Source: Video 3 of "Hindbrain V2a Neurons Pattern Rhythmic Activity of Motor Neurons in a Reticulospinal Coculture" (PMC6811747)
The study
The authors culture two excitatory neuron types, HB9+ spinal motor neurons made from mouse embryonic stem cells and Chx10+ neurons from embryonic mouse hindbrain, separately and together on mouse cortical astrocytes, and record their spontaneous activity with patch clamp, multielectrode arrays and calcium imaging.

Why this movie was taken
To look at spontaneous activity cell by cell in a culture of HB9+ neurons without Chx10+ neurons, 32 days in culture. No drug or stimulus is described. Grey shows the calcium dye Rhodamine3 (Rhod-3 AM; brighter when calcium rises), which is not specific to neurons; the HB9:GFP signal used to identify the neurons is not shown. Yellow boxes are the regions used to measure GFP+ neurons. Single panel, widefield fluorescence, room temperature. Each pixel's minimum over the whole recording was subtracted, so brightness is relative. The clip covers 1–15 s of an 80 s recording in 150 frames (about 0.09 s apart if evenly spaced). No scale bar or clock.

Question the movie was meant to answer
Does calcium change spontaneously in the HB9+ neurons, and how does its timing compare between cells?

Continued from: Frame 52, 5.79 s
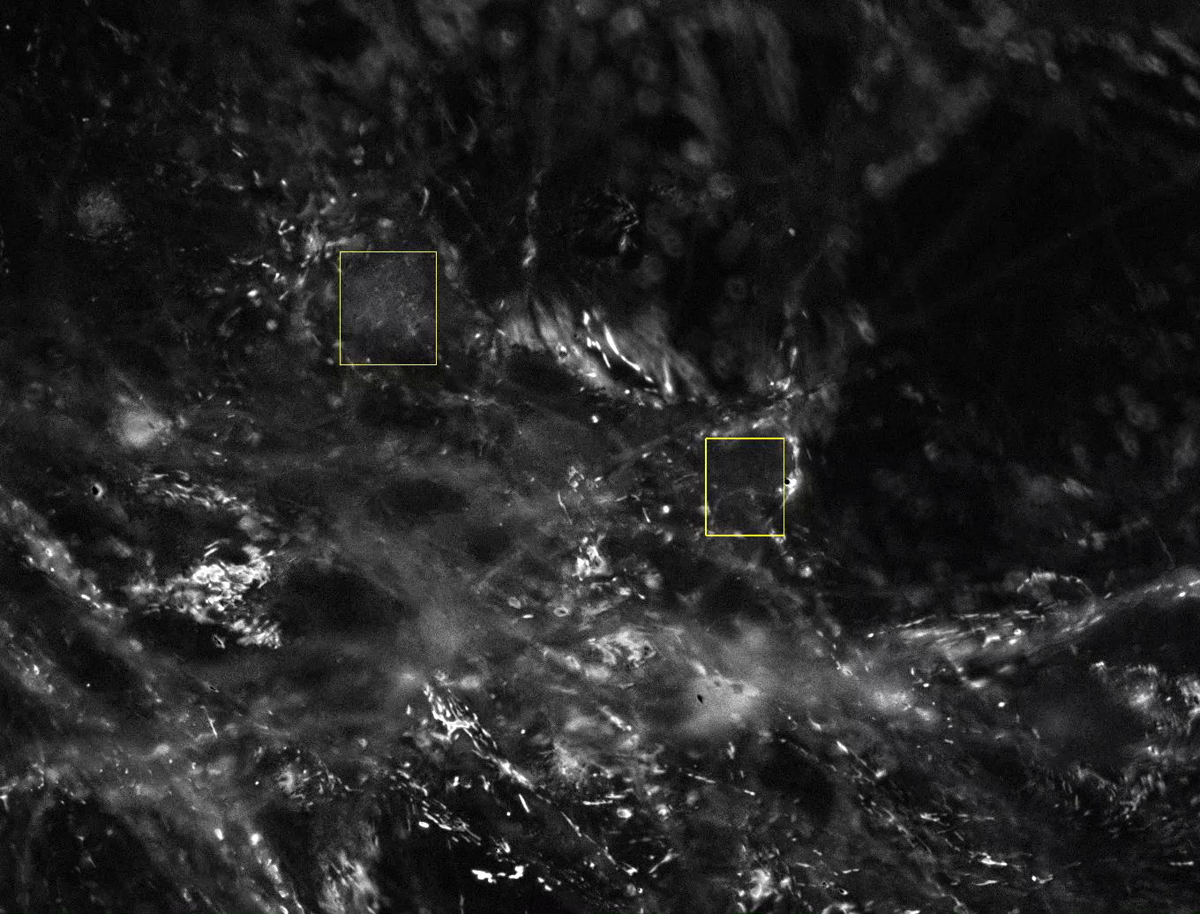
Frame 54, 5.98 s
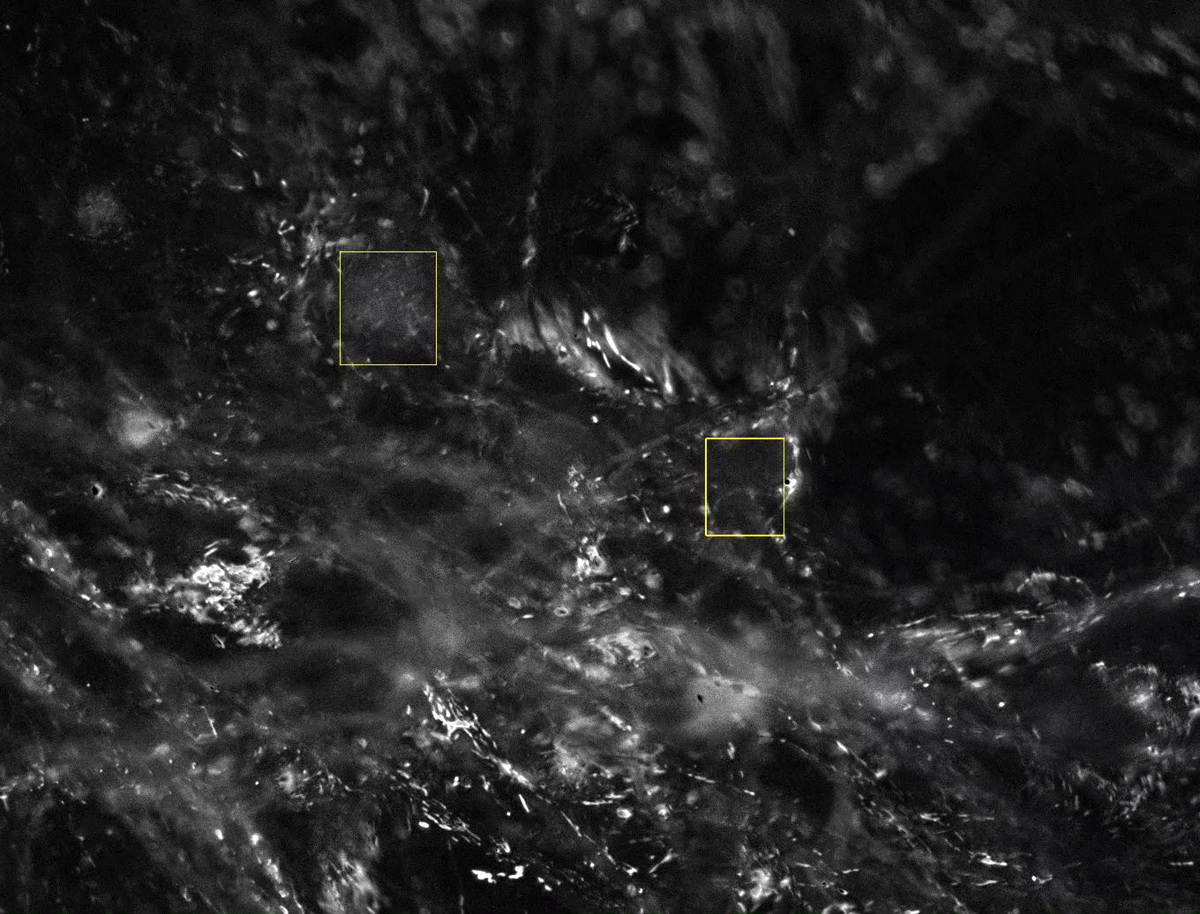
The second burst has already peaked, and calcium clearance now outpaces entry. The neurons hold their signal roughly level from 5.79 to 5.89 s, then dim by 5.98 s, most clearly in the hazy neurite bundles toward the lower left and the web below the left boxed neuron. The first burst kept building for about 0.3 s, until 2.13 s, whereas this one reached its plateau within about 0.1 s of appearing. Firing was therefore probably briefer, perhaps because synaptic vesicles had only partly refilled or spike-activated potassium currents had not fully decayed; the movie cannot separate these.

The body of the multipolar neuron at lower right peaks one frame after the neurites and stays bright, as a larger volume would. Faint traces of the probable axons remain at upper right. Both boxed HB9+ neurons hold their plateau through 5.98 s, the left flat and the right barely falling. Their step therefore follows the network's timing, although neither box shows a rise larger than its surroundings.

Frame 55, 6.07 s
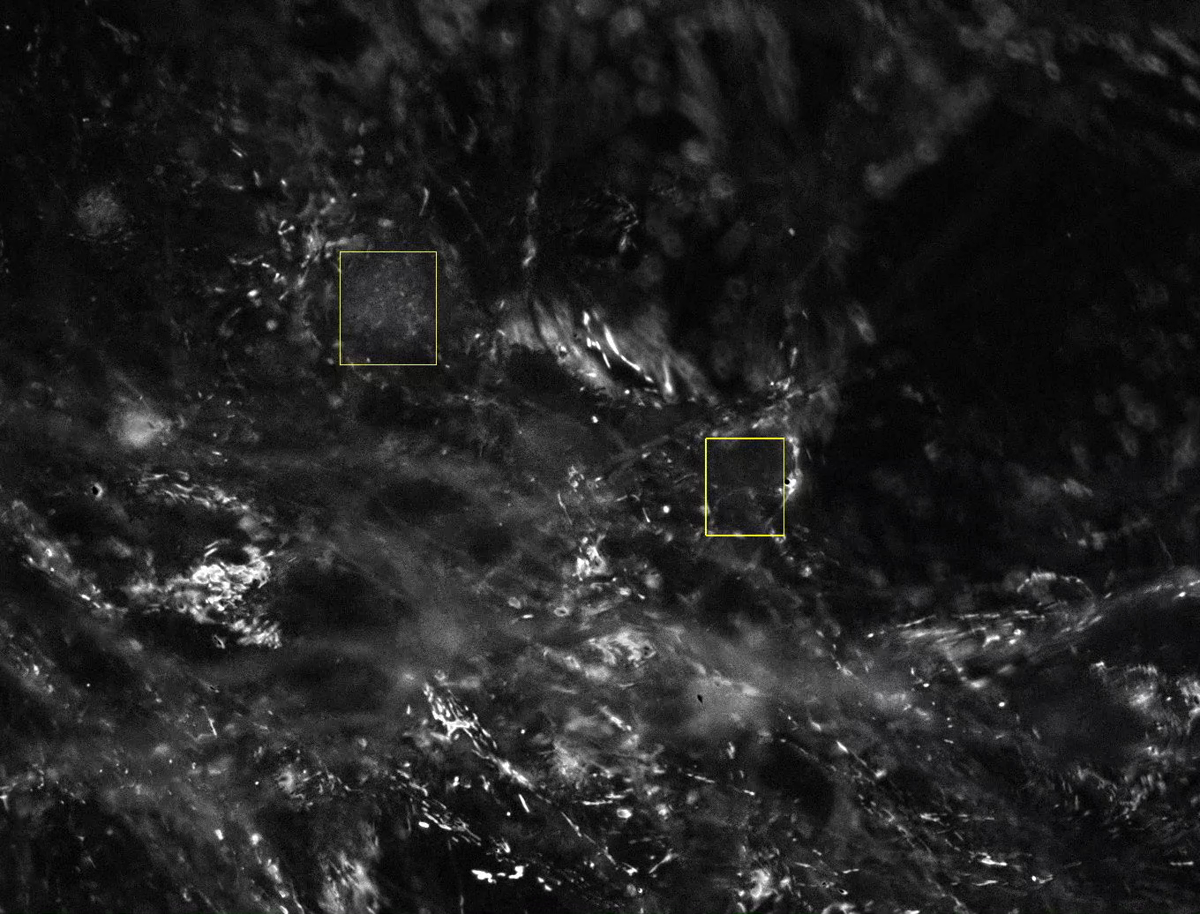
The neurons keep clearing calcium from the second burst, with no sign of renewed entry over this 0.09 s. The haze over the converging neurites and the broad area below the right boxed neuron dim together, and the faint, probable axons at upper right fade with them. Neurites toward the lower left have now lost about 40% of their rise, whereas the body of the multipolar neuron at lower right has lost only about a tenth. Small volumes again empty before a large one, which supports the idea that high membrane-to-volume ratio helps pumps and exchangers work faster.

The two boxed HB9+ neurons now differ. The right box falls as fast as the neurites, losing about 30% of its rise, while the left falls only slightly, by about 13%. The left signal may therefore include more of a slow-clearing soma, and the right more of the crossing neurites; one frame of decay does not settle it. The rod-filled patches hold fairly steady, so the dimming belongs to the burst-active structures rather than to the lamp.

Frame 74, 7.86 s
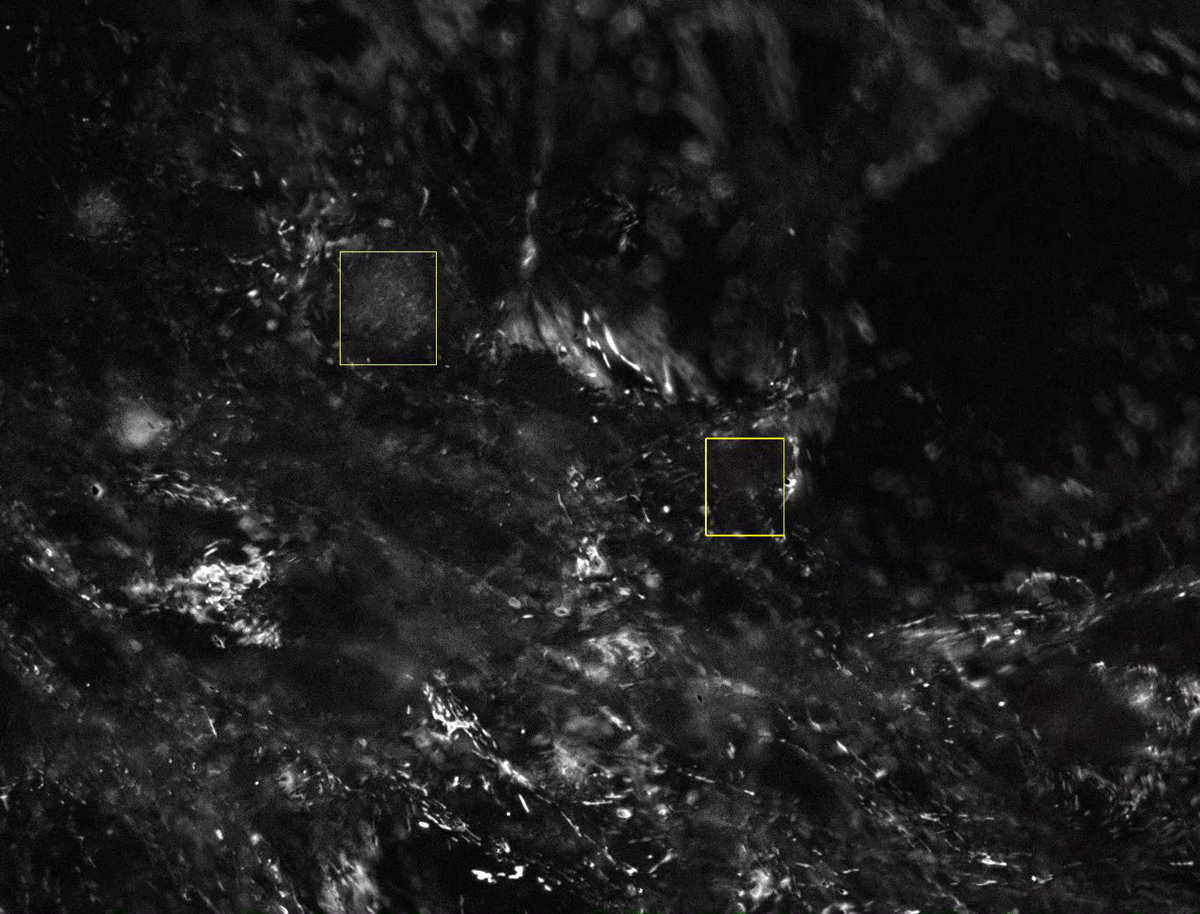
The neurons finish clearing most of the second burst's calcium, with no third volley by 7.86 s, about 2.2 s after the second began. The haze over the converging neurites and below the right boxed neuron falls fastest until roughly 6.6 to 7.0 s, then declines slowly. This repeats the first burst's recovery, so removal capacity appears similar each time, while synapses and channels probably recover.

Two neurons keep firing on their own. The beaded process between the boxes jumps at 6.17, 6.64, 7.01, 7.48 and 7.77 s, each time with the thick neurite at the far upper right and a thin axon crossing the lower left. These are probably branches of one neuron spiking tonically, faster than before. The cell below the right box, which led the second burst, gives small transients at 6.83, 7.20 and 7.77 s without recruiting the network, so its firing alone is not enough.

Both boxed HB9+ neurons dim over this interval, the right losing over 80% of its burst rise and the left about two thirds. The left cell body keeps a diffuse glow above its level before the burst, so part of that signal outlasts burst calcium. In the right box, the curved band fades with the network again.

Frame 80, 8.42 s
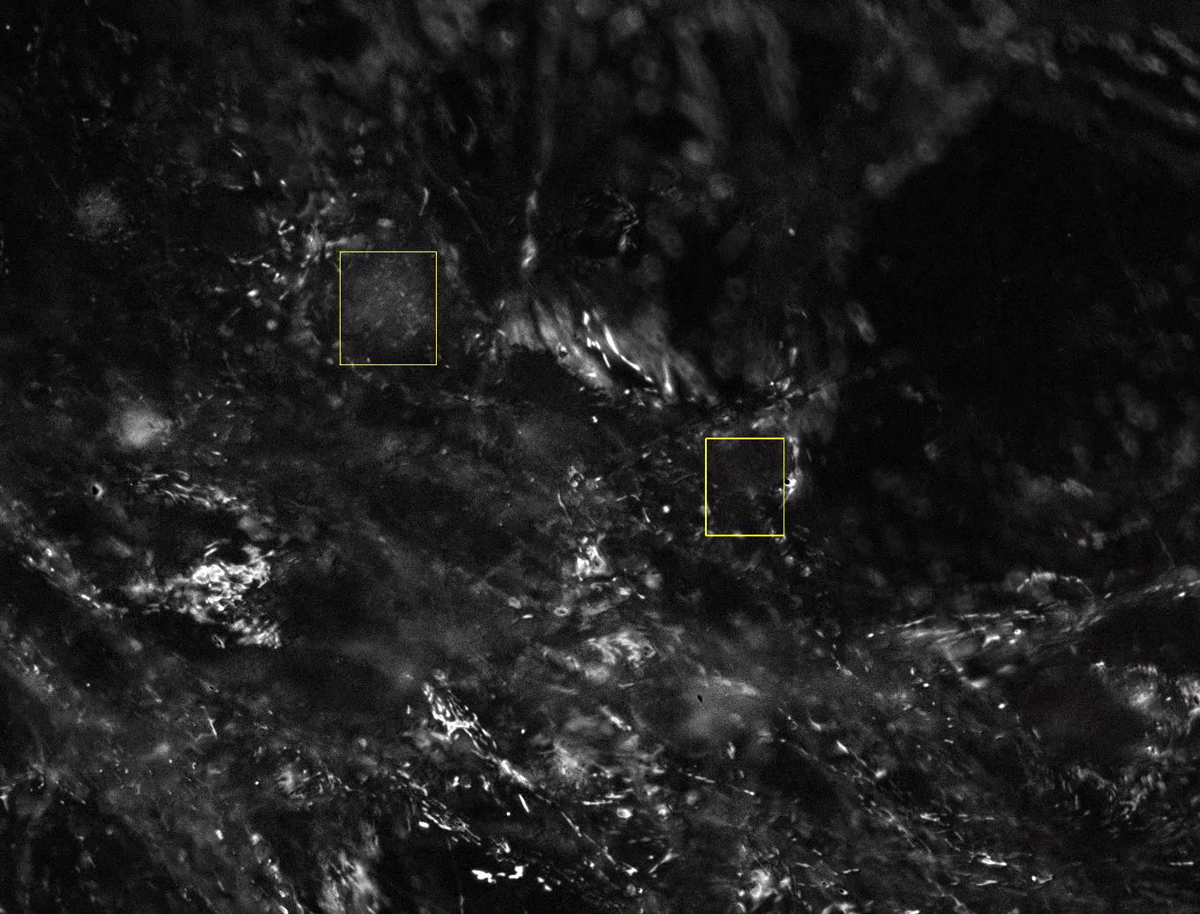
The network fires a third volley, about 2.7 s after the second began, compared with 3.9 s between the first two. Most neurons stay quiet through 8.33 s, then by 8.42 s calcium has risen together in the neurite bundles toward the lower left, below the right boxed neuron and, weakly, in probable axons at upper right. The shorter wait might follow from the briefer second burst, which would have left less synaptic depression or potassium current to recover from; two intervals cannot establish this. The cell below the right box is again among the first and strongest, but the lower-left bundle now rises with it, so more than one cell may help to lead.

Neither boxed HB9+ neuron shows more than a trace of a rise. Varicosities around them, lit as at the second onset, brighten first, as expected if presynaptic terminals fire before their targets fill with calcium.

The beaded process between the boxes also jumps in this same frame, with its linked branches. Its neuron had been firing on its own schedule, so it may have been recruited or may simply coincide.

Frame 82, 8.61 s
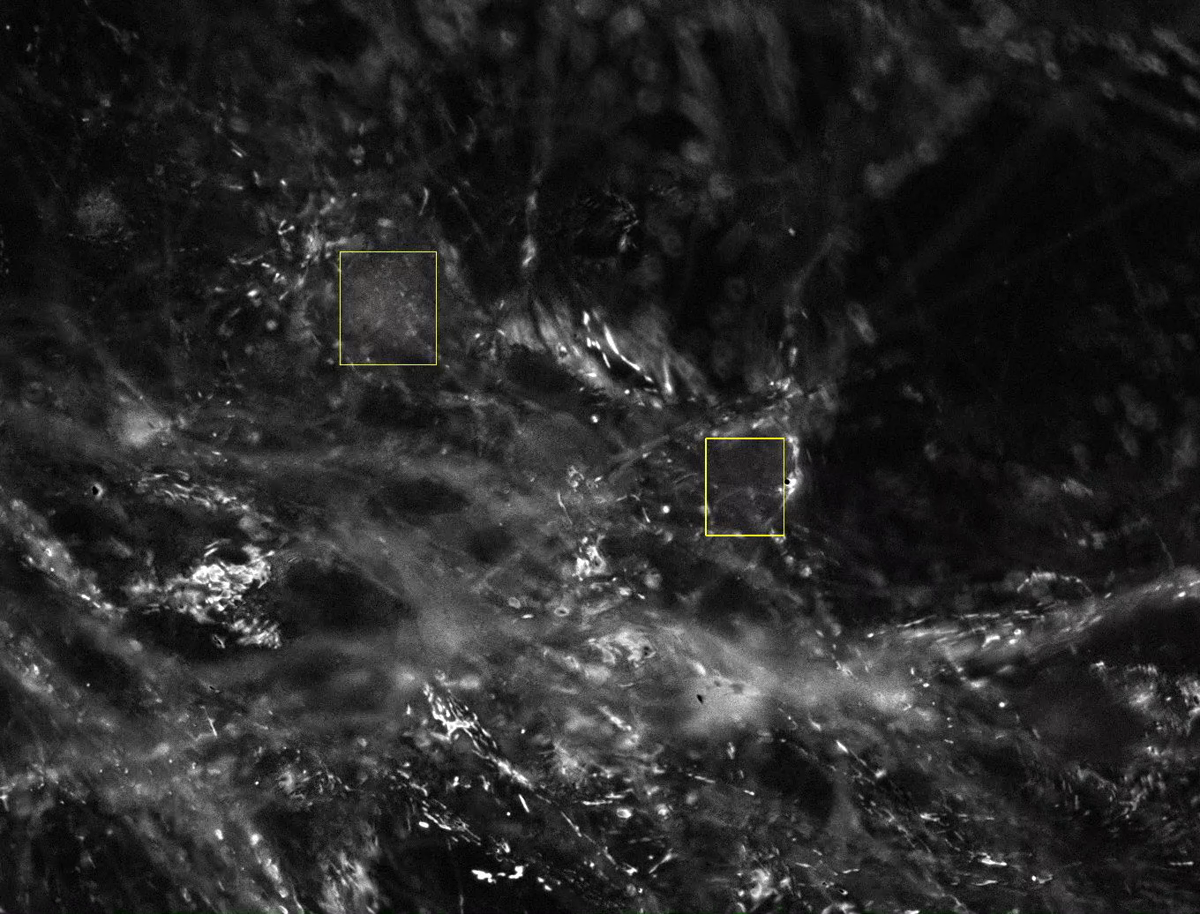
The third volley becomes a network-wide burst that builds through 8.61 s, so firing probably continues and calcium enters faster than neurons can remove it. The neurites below the left boxed neuron and the broad area below the right one brighten steeply by 8.52 s, then more gently through 8.61 s, while thin, probable axons extend the response across the upper right. The body of the multipolar neuron at lower right lags by about a frame.

This rise of about 0.2 s resembles the first burst more than the brief second one, despite the shorter wait. Time since the last burst therefore cannot alone set burst duration; a lighter preceding burst may have left synapses and channels better recovered, though chance differences in recruitment are also possible.

Both boxed HB9+ neurons rise clearly and together, by about 16 and 19 grey levels over two frames, and the large rounded cell between the boxes brightens as well. The right box also regains its curved band. These changes follow the network's timing, but tissue around each box rises as much, so overlapping out-of-focus neurites could still produce them.

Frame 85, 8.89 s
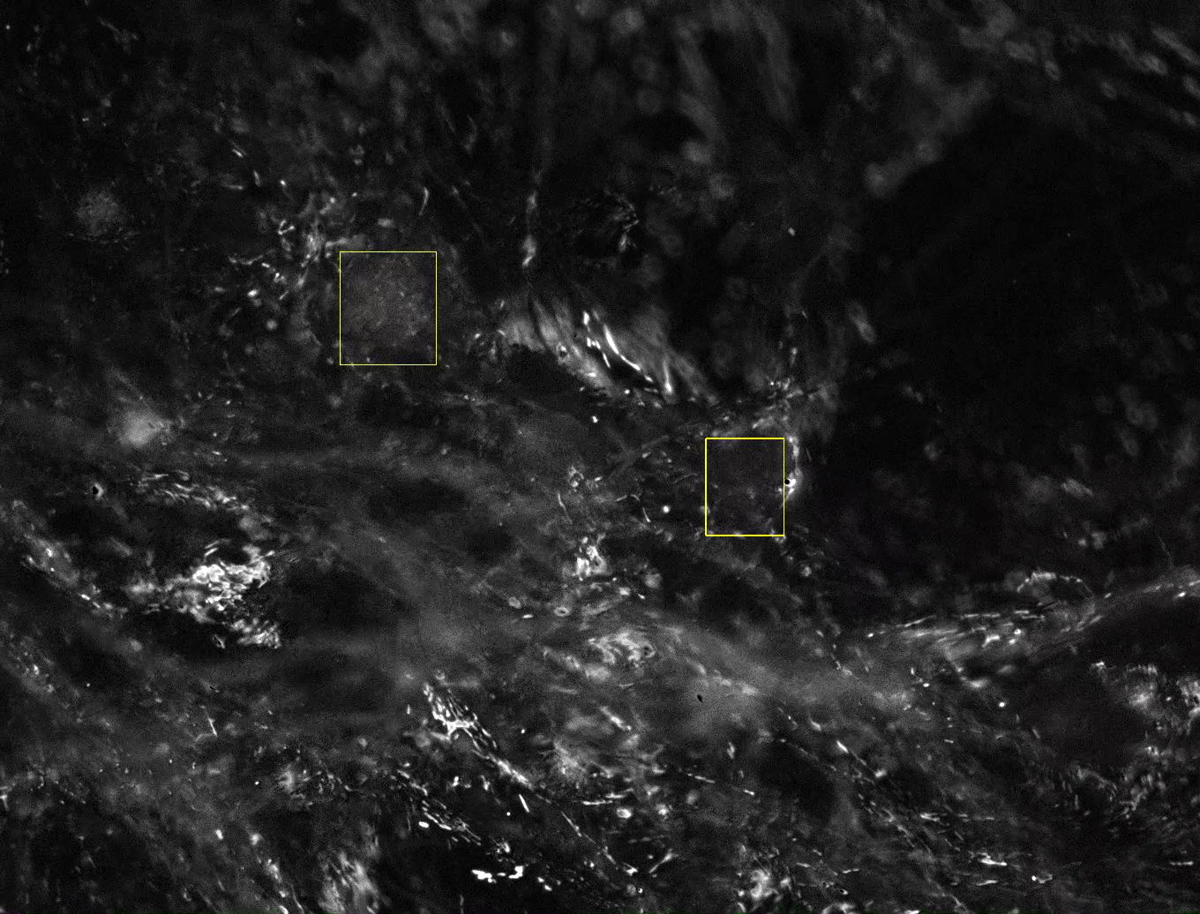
The third burst has ended its build-up, and the neurons now remove calcium faster than it enters, so firing has probably slowed sharply. Signal in the neurite web and the broad area below the right boxed neuron eases by 8.70 s, then keeps dropping through 8.89 s.

Most structures lose more than half of their rise within 0.3 s, including the haze below the right box, the neurites toward the lower left and the thin, probable axons at upper right. The broad area there clears as fast as the neurites, so much of it may be a mat of overlapping, out-of-focus processes around the active cell. Only the multipolar body at lower right holds on longer, as a larger volume should.

Both boxed HB9+ neurons fall with the network: the right loses its faint glow and over half of its rise, and the left about two thirds. The large rounded cell between the boxes dims in parallel. The left cell body still keeps the steady glow that it had before the volley. The boxes are thus synchronous with each other and with the network, but the surrounding tissue follows the same course, so the somatic share is unresolved.

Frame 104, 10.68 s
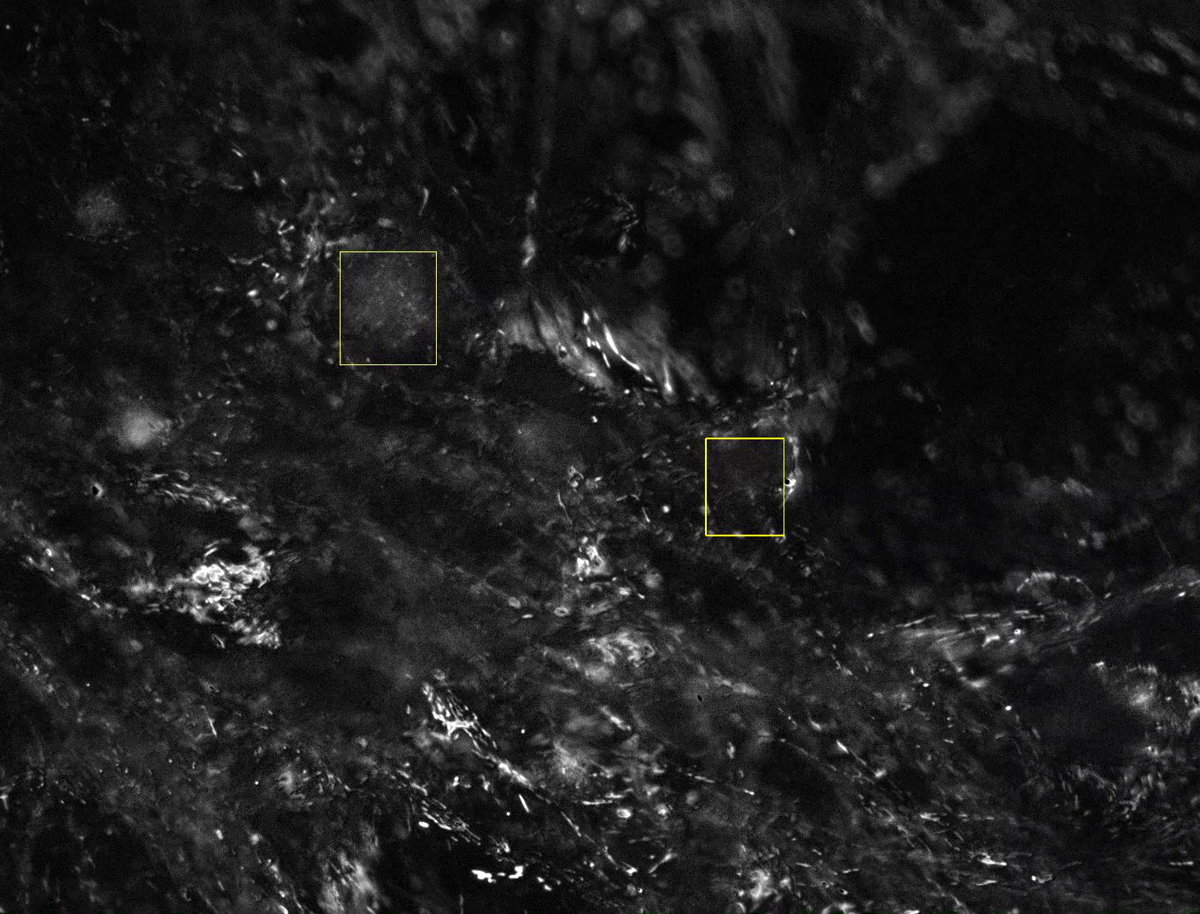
The neurons clear most of the third burst's calcium and fire no fourth network burst by 10.68 s. The haze over the converging neurites and below the right boxed neuron falls fastest until about 9.5 s, then more slowly. Three bursts have now ended in this same fast-then-slow decay, and the level reached after the second and third is close to that after the first, so little accumulates across most of the network from one burst to the next.

Firing continues in separate cells. The beaded neuron between the boxes gives transients at 8.99, 9.74 and 10.30 s. The cell below the right boxed neuron fires at 9.93 and 10.21 s. At 10.30 to 10.40 s the neurite bundles toward the lower left flare by themselves, about as strongly relative to their surroundings as at the third onset, yet the rest of the network does not follow. Such a confined volley shows that local firing can fail to spread, perhaps because synapses or channels had not recovered.

The right HB9+ neuron lies near baseline, with no clear event of its own. The left one settles back to its glow, which now stands higher than it did after the first burst.

